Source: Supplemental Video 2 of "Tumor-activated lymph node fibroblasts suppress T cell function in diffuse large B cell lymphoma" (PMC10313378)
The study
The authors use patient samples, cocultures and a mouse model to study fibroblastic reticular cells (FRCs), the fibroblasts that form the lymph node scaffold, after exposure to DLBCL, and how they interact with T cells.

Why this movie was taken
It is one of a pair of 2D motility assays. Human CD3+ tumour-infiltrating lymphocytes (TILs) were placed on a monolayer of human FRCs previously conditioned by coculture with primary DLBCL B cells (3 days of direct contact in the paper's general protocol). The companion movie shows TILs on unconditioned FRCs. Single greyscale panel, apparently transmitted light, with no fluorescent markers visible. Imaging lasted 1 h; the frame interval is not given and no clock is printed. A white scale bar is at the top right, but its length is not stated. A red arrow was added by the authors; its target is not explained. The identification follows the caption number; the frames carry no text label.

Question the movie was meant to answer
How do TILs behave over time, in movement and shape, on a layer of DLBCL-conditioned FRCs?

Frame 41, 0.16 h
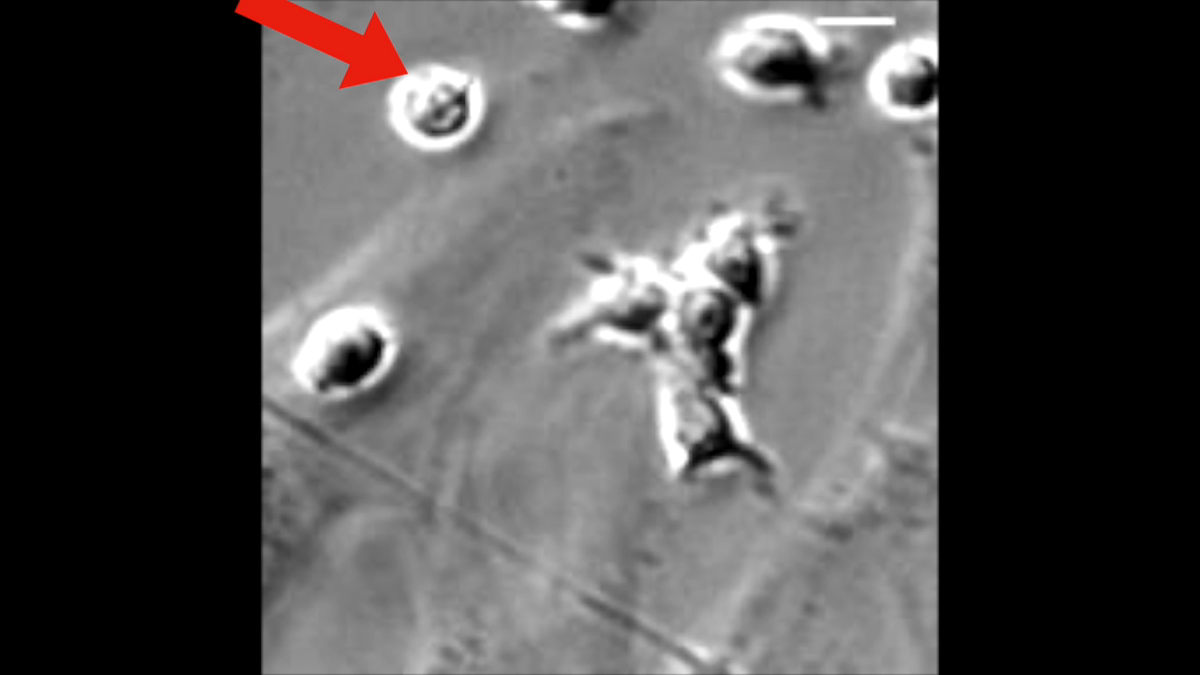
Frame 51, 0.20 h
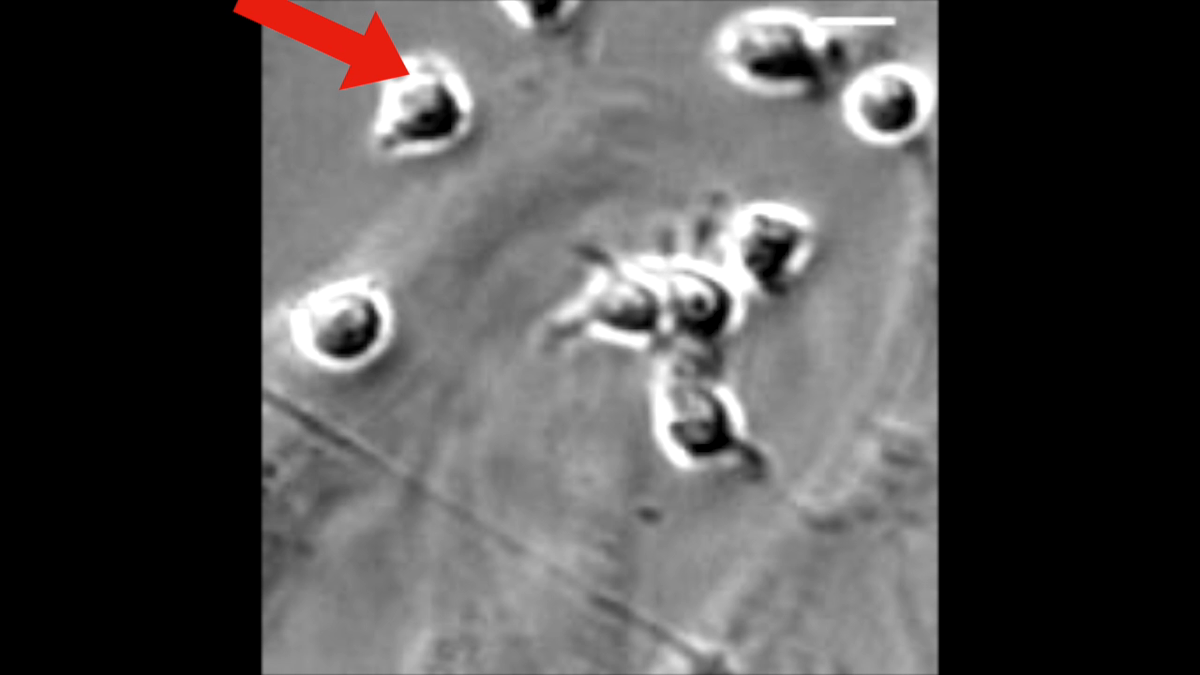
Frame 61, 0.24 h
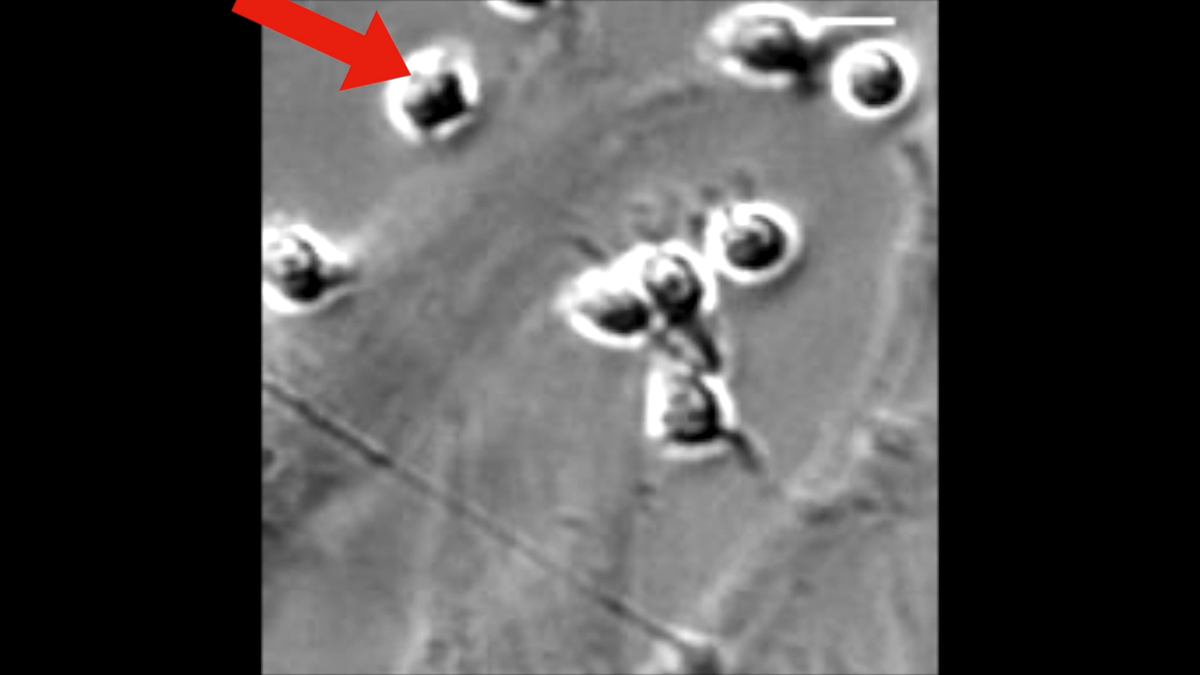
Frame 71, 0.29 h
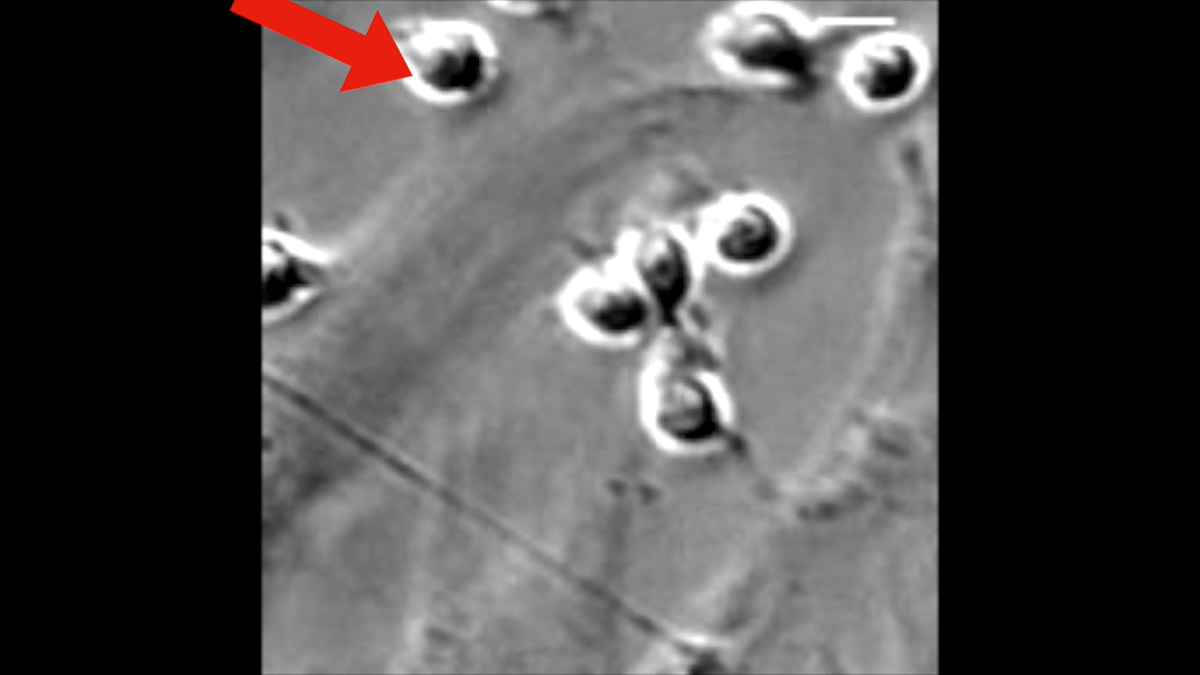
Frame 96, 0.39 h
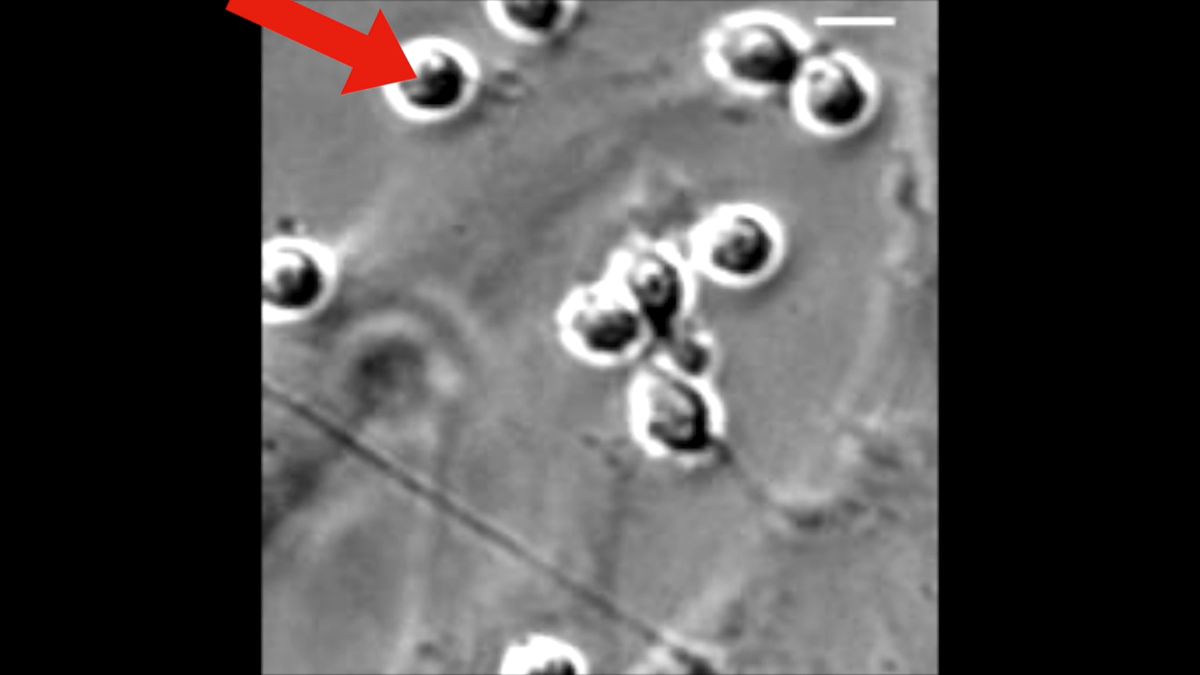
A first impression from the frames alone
A dynamic ruffled link condenses into a compact bar that persists to the end. Seen: the link is a broad ruffled strip, then a straight rod near 0.24 h, a knob near 0.39 h, a beaded bridge near 0.49 h, and a dark bar from about 0.57 h to the end. The two cell bodies remain slightly apart with the bar between them. Inference: this may be a matured adhesive contact, a fused or interlocked pair of uropods, or a membrane fragment pinched off and trapped between the cells. The change from dynamic to fixed coincides with quieting of the cluster, which makes a stabilising contact plausible but not shown.

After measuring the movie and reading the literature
A T cell's foot beside its neighbour
At one junction in one clump of T cells, a short dark foot that appears to belong to one cell stays beside its neighbour for about 20-30 minutes after rounding up; it looks like the known T cell tail (uropod), but no label proves this.

T cells crawl with a soft front and a narrow rear foot, the uropod, and usually draw the foot in when they round up. The question was whether a dark bar between two tumour-infiltrating T cells on lymphoma-conditioned fibroblasts is a maturing contact. The tests that would decide this, labels and blockade or cutting, cannot be run on these images. This is one junction of three, in one cluster, in one movie.

The bar is there. The movie holds 50 separate images, each repeated five times. A ruffled strip gives way to a rod, knob, beaded tail and flat dark patch whose arm is withdrawn by about frame 158; the compact remainder lasts to the end. Before about frame 118 the shape changes at nearly every image, so condensation of one structure is not shown.

Late images favour the middle cell as owner. A dark neck joins it to the bar in 19 of 19 images, while the gap to the lower cell is at background or slightly brighter. The bar keeps a steadier distance from the middle cell (SD 1.5 against 2.8 px). That cell tapered towards the link before rounding. Several results go against this. In 8 of 16 earlier images the link also joined the lower cell, once more strongly than the middle cell, and movement correlations hardly separate the two. The early link may have been shared.

One lone mouse T cell in Video 3 makes a similar dark, forked knob while rounding, then appears to draw it in. This form therefore may not need a partner. The match is mainly visual: the neck measurement failed in several images and the dark area partly rose again. No lasting bar between two T cells was seen in sampled images of three other movies.

A stabilising role gains little. Both neighbouring pairs without a bar hold at least as steadily, and the cell bodies quieten before the link. Adhesion of the foot, to the lower cell or the fibroblast, remains untested.

The paper reports slower, rounder T cells and implicates ICAM-1 on fibroblasts; the passages and figures viewed (7, 9, Supplementary 6J-O) do not describe the bar. Uropods holding other T cells for over 20 minutes are published in another setting (PMC2965768). The best reading is a retained uropod-like protrusion, one new example of a known thing. Nothing here shows that lymphoma conditioning causes it.

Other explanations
Ownership and adhesion are not exclusive; the figures are for the main explanation.

1. Adhesive T-T contact or interlocked uropods stabilising the cluster: 20%. For: bar lies between the cells to the end; dark path to both cells in 8 of 16 early images; the late gap to the lower cell is only near background (-1 to +31). Against: 2 of 2 barless neighbour pairs hold at least as steadily; bodies quieten before the link. A thin contact cannot be excluded.

2. Pinched-off membrane fragment: 9%. For: compact and almost static at the end. Against: the dark neck persists in 19 of 19 late images, although overlap can imitate a neck.

3. Optical gap between phase halos: 5%. For: clipped images; the mid-left gap falls to -22 in some images. Against: mean gaps at the two barless junctions are +18 and +73; the patch had an arm that was withdrawn.

4. FRC membrane or debris below the cells: 6%. For: step correlation with FRC texture is still 0.77; small debris is present. Against: it follows a mobile tail and shifts against FRC texture (SD 5.1 px in x, against 1.5 px relative to the middle cell).

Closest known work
Nearest: PMC2965768 (opened at passages), HIV Gag in T cell uropods. Same: T cell uropods contact other T cells and hold them for over 20 min in live imaging; it states that uninfected T cell uropods also mediate contacts with other cells. Differs: the live example is HIV-1 infected, fluorescently marked and still moving; no FRCs. Left as new: only one unlabelled example, on a DLBCL-conditioned FRC layer, of a foot-like bar that stays after the cells round up.

PMC6143661 (opened at passages): LFA-1/ICAM-1-dependent CD8 T cell aggregates in mouse tumours. Same: T cells cluster. Differs: no single link followed in the passages read.

PMC3619129, PMC3757496, PMC2808253 (not opened; abstracts only): uropod composition and stability.

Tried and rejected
- Repeated frames: 5 copies each, allowed for.
- Drift: cells and FRC texture tracked separately; step correlations do not settle ownership.
- Halo gap: compared with 2 barless pairs; disfavoured, not excluded.
- Bar stabilises the cluster: not supported, 2 of 2 barless pairs hold as well or better.
- First connectivity test could route through open background; repeated in a corridor for frames 158-248 only. The early frames were not repeated.
- Bar area rises from about 820 to 1,500 px at frames 123-248, which goes against 'condenses', but the window includes cell edges.
- Lower-cell tail count was noisy and unused.
- S3 neck test inconsistent; S3 dark area reads 410-558 px after frame 555.
- Not done: count of retained feet across all cells on both FRC types; S5 and S6.

